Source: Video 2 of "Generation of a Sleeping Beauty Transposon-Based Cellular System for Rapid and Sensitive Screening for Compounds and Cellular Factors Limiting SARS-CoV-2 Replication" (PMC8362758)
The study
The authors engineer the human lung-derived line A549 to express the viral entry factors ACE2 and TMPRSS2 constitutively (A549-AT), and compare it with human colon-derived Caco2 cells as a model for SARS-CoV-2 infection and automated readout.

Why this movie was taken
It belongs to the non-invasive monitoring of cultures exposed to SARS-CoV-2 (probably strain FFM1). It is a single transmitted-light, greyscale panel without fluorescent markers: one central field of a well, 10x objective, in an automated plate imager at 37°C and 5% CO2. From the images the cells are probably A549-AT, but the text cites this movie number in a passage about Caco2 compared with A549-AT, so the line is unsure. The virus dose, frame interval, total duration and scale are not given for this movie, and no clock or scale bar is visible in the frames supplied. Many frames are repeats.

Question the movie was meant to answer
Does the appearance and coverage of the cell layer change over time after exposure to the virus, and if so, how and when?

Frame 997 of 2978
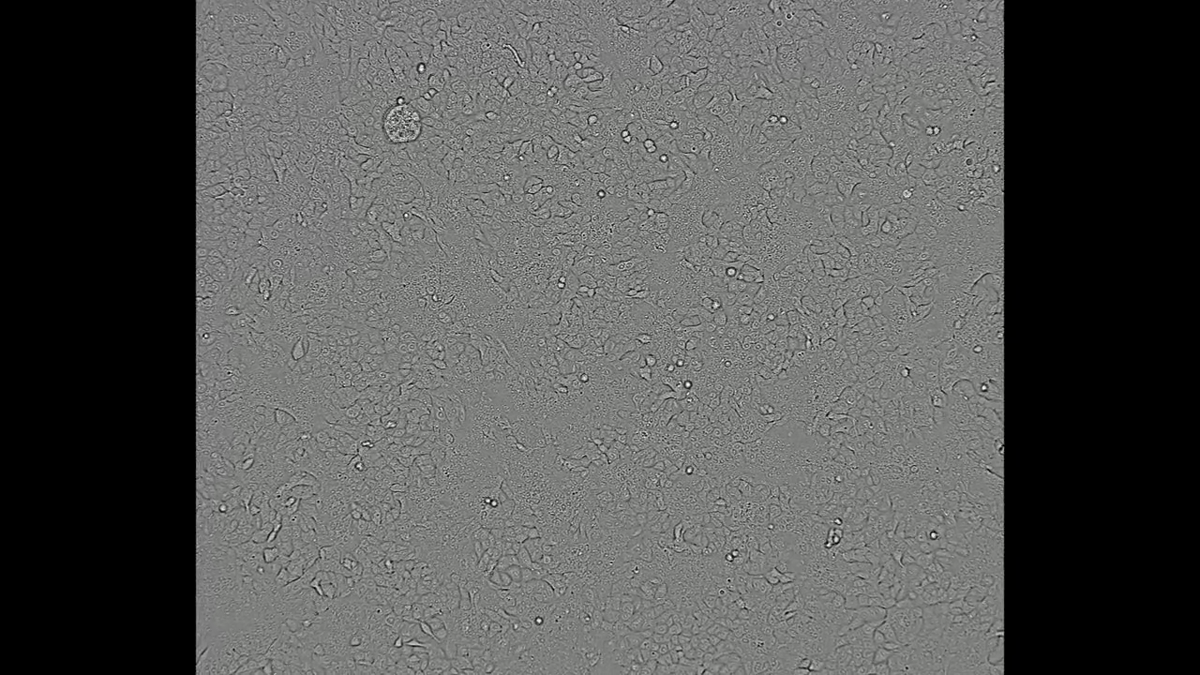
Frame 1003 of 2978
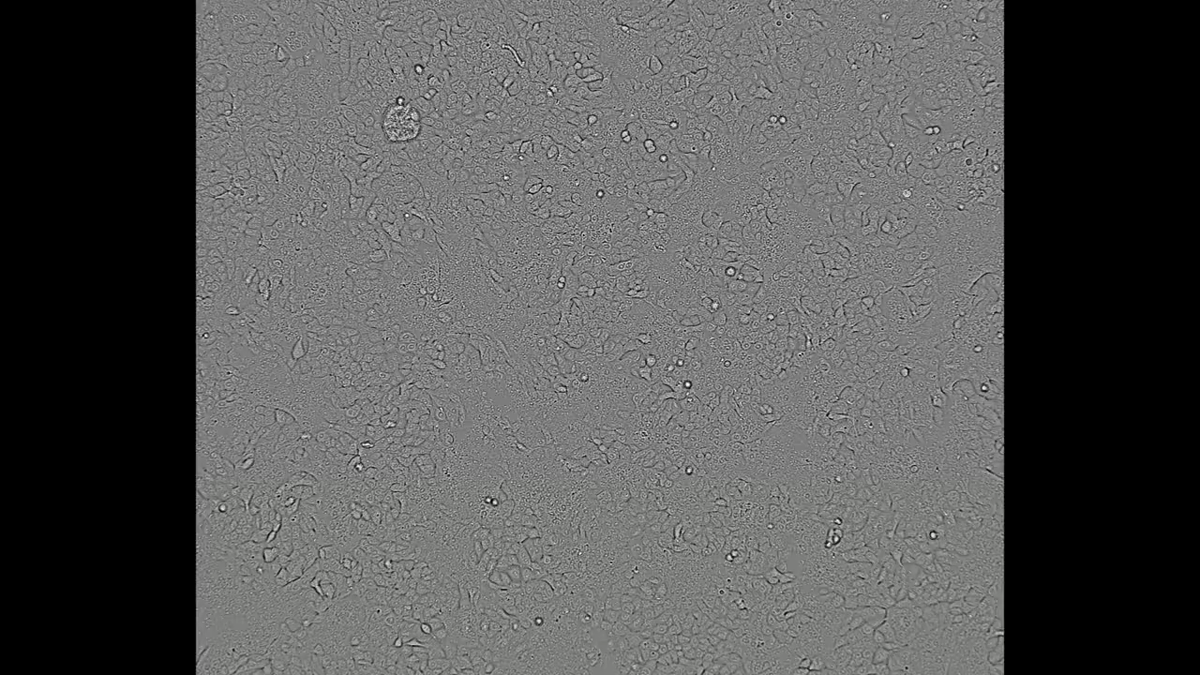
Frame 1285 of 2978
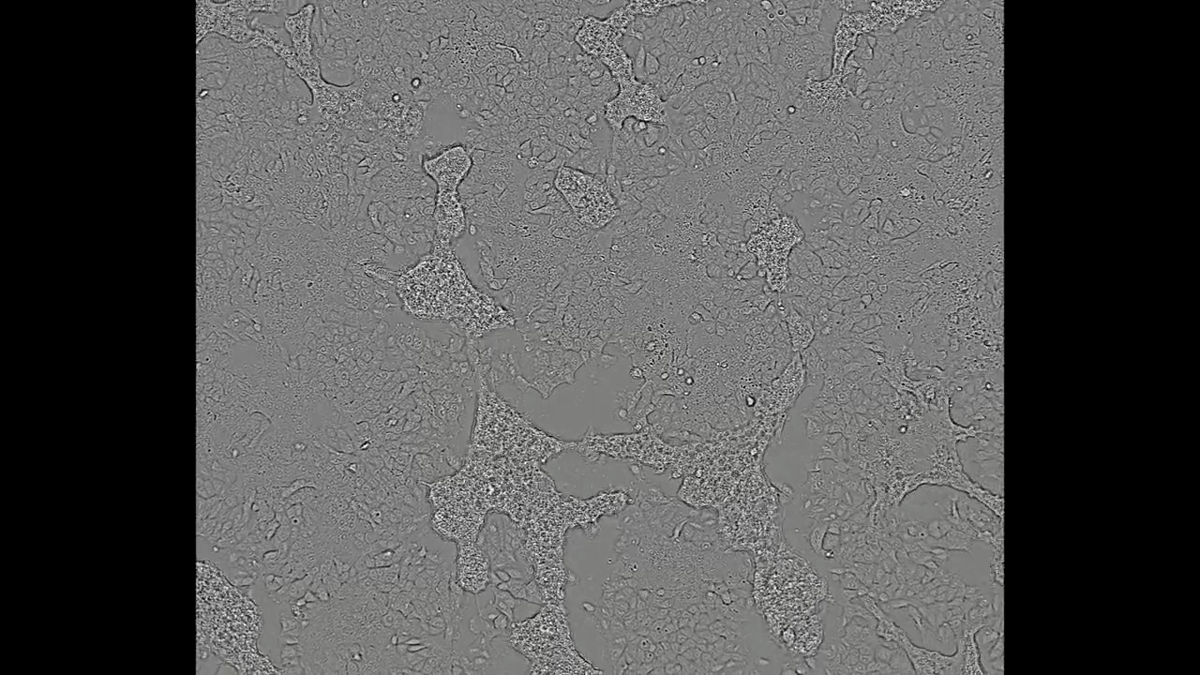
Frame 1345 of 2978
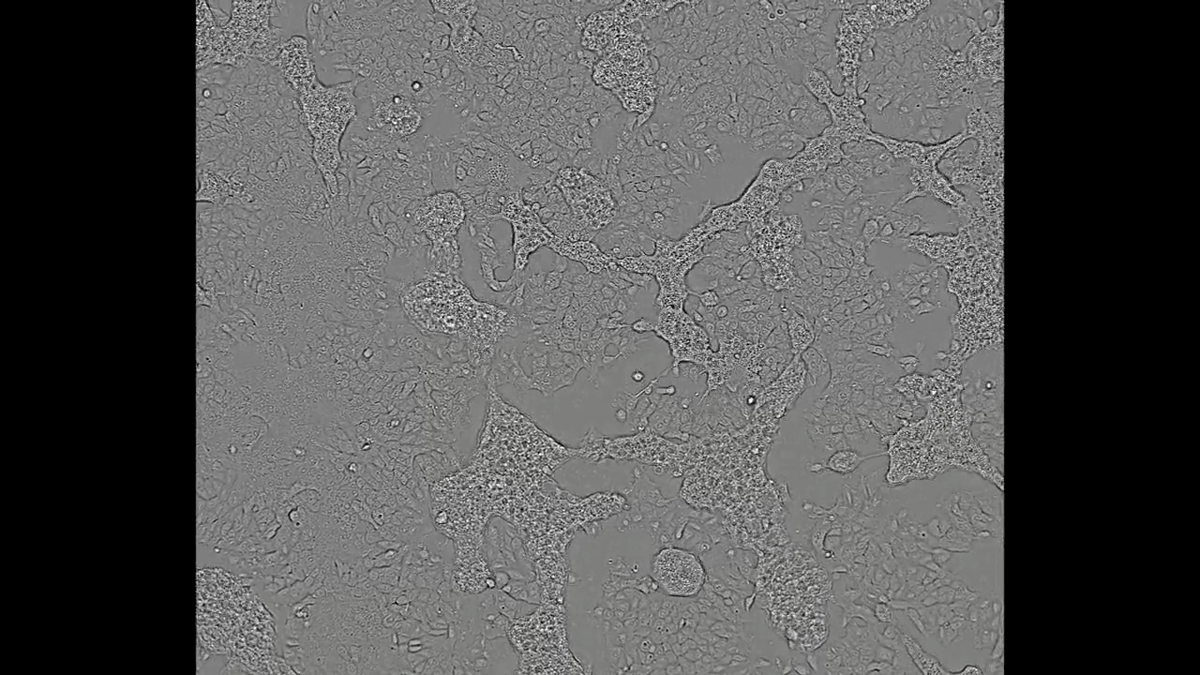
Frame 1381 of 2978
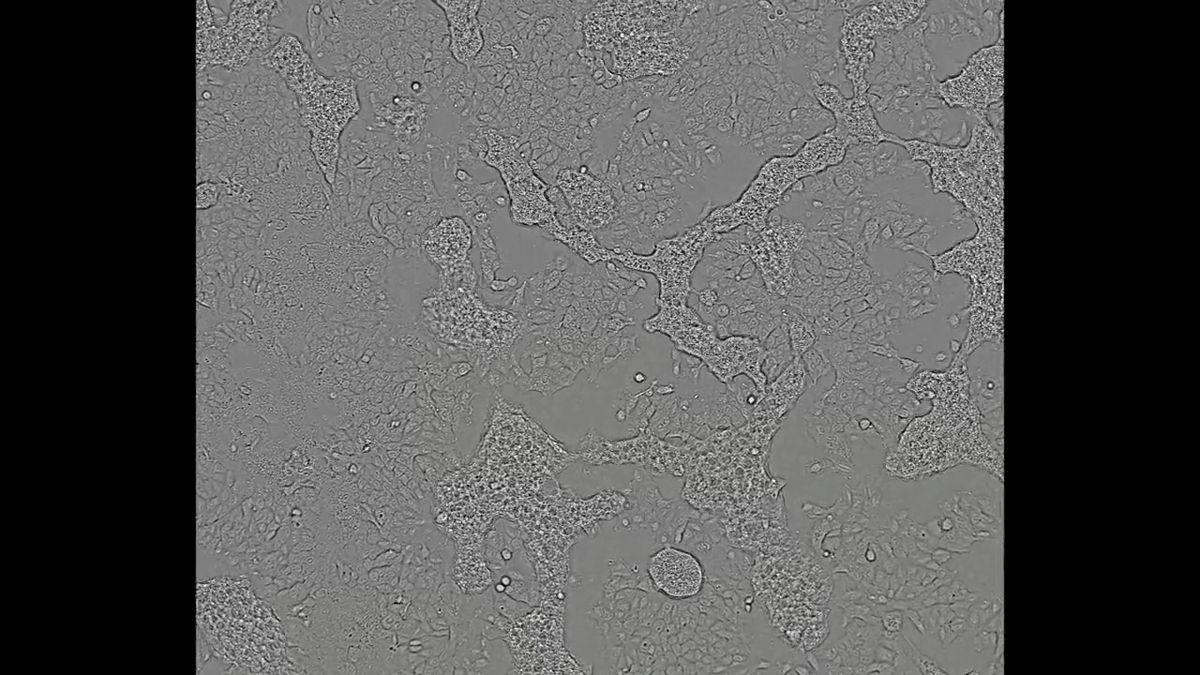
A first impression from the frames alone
Focal clusters of coarse dark grains appear in flat syncytia and seem to mark where contraction will gather. Seen: at frame 1106 compact clusters of coarse dark grains stand out in fused cytoplasm that is otherwise fine-grained. By 1191 an oval lies at one such site and a thick mass at another. At 1276-1285 a similar cluster lies right of centre, and by 1345 the central band has condensed through about that place. The notes treat graininess as a general precursor; these clusters are more local and may predict position as well as timing. Inference: they may be gathered nuclei and centrosomes organising contractile cytoplasm, or vacuoles marking a local ion or calcium failure that starts contraction. If contraction is launched from an internal organising centre, infection stage and anchorage are not the whole explanation.

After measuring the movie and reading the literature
Dark grain clusters precede some syncytium collapses, not all
In flat giant cells made by SARS-CoV-2 infection, a clump of dark grains sometimes builds up before the giant cell shrinks towards that spot (grains came before movement in 9 of 21 collapse events in this movie), but most collapses do not clearly show this order and the link did not repeat in the second infected culture (3 of 22).

Giant fused cells in this SARS-CoV-2 culture lie flat for a long time, then pull together into thick granular cords and leave bare floor. The first reader saw clusters of coarse dark grains in the flat stage and proposed that they mark where contraction will gather.

The decisive checks are mixed to negative. In Video_1, an infected culture with the same collapse, clusters were followed by a mass no more often than chance (28 of 177 against 23.3), event ranks were below one half, and grains rose before movement in only 3 of 22 events. Video_3 forms no cords, no uninfected movie exists here, and cause cannot be tested without markers.

In the main movie the grains are real: they stay in place over many frames and are not focus or drift. Grains rose first in 9 of 21 events by automatic onset. Of seven sites inspected by eye, three showed grains first. The clearest, which I chose after the fact, gained grains from frame 1061 to 1151 with almost no inflow; inflow began at 1166 and a mass formed there. The reader's right-of-centre cluster also led motion. The oval already had inflow at 1091, before the cluster seen at 1106, and the lower centre had scattered grains and was swept from the right; the automatic onsets give the opposite order for these two, so they are unsettled.

Clusters in the main movie were followed by a nearby mass about three times as often as random points (52 of 203 against 17.9; 50 of 137 against 16.2 in estimated fused areas), though repeated views inflate certainty, and 151 of 203 predicted nothing. At event level the preference is present 50-75 frames ahead and gone at 100.

The likeliest reading is that some clusters are lipid droplets and vesicles collecting in the organelle hub of an old syncytium, while at many other sites grains simply appear as contraction packs the cytoplasm. Infected U2OS syncytia accumulate growing lipid droplets in the nuclear cluster zone (PMC11166935), and source Figure 5D shows nuclei around a spike-rich centre. Identity is inferred; a contractile organiser or calcium failure has no direct support.

The source paper reports roughness rising before confluence falls, and Figure 5C pictures a grain cluster in a flat area at 24 h and a contracted granular mass at 26 h. It does not discuss position. What is left as new is a modest position link in one movie that its replicate did not show.

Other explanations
1. Mechanical crowding: contraction has begun and packs or thickens cytoplasm, making grains visible. For: movement first in most events (11 of 21 main, 19 of 22 Video_1); (549,490) and (573,248) by site series; in pooled curves movement rises alongside grain density. Against: site A, about 100 frames of grains with inflow near zero. Probably true for most events; as sole explanation of all clusters 30%.
2. Internal contractile organising centre (centrosomes, nuclei) launching contraction. For: main-movie enrichment, inflow to site A after 1166. Against: 151 of 203 clusters did not become masses, contraction sweeps in from neighbours, nothing in Video_1. Needs reporters or perturbation, not available. 7%.
3. Vacuoles marking local ion or calcium failure or early death. For: grains coarsen before collapse; Spike/ACE2 syncytia die by caspase-9/GSDME pyroptosis. Against: no calcium or death marker. 10%.
4. Focus, compression, drift or detector error. Against: the same cluster persists in one place over many frames, jitter about 0.7 px. Round cells and debris add false clusters. About 3% for site A.

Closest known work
Nearest, PMC11166935 (passages opened): label-free time-lapse of SARS-CoV-2 syncytia in U2OS; nuclei cluster quickly and that zone hosts growing lipid droplets accumulating over time, not seen in Syncytin-1 syncytia. Same: small bodies gather in one zone of infected syncytia. Differs: cell line, contrast method, and in the passages read no test of position against later contraction.
PMC8384103 (opened): syncytia grow then rupture by caspase-9/GSDME pyroptosis. Same: end stage. Differs: bubbles and rupture, no grain clusters or contraction centre.
PMC7952828 (not opened, abstract seen): vacuoles and lipid droplets after infection; ultrastructure, no prediction.
PMC8362758 (source): roughness before confluence loss; Figure 5C sequence.
Left as new: only the position link, seen in one movie and not repeated in the other.

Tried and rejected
Plain high-pass texture also picks up borders and round cells; replaced by isotropic dark-spot counts. Local image decorrelation as a contracted-area mask covered 62-93% of the field and was useless as a control. In that same run, hits within 100 frames without excluding imminent mass were 66/310 vs 25.9 (main) and 59/316 vs 51.6 (Video_1); new masses preceded by a cluster were 29 of 46 and 29 of 73. Pixel AUC of future mass against future bare ground (main 0.64 at lead 100, Video_1 0.50) was not relied on, since mass is defined partly by grain density and short leads are circular. Automatic onsets and site series disagree at the oval and lower centre; neighbouring contraction enters the motion window and the grain baseline is near zero, so neither order is firm. The fused-area mask is approximate and its main-movie overlay was not drawn. Onset near frame 1090 resembles the lower-dose A549-AT curves of Figure 5A, but no time scale is given, so leads stay in frames. Not possible here: blinded human scoring, uninfected control, DNA, centrosome, calcium, actin or lipid markers.

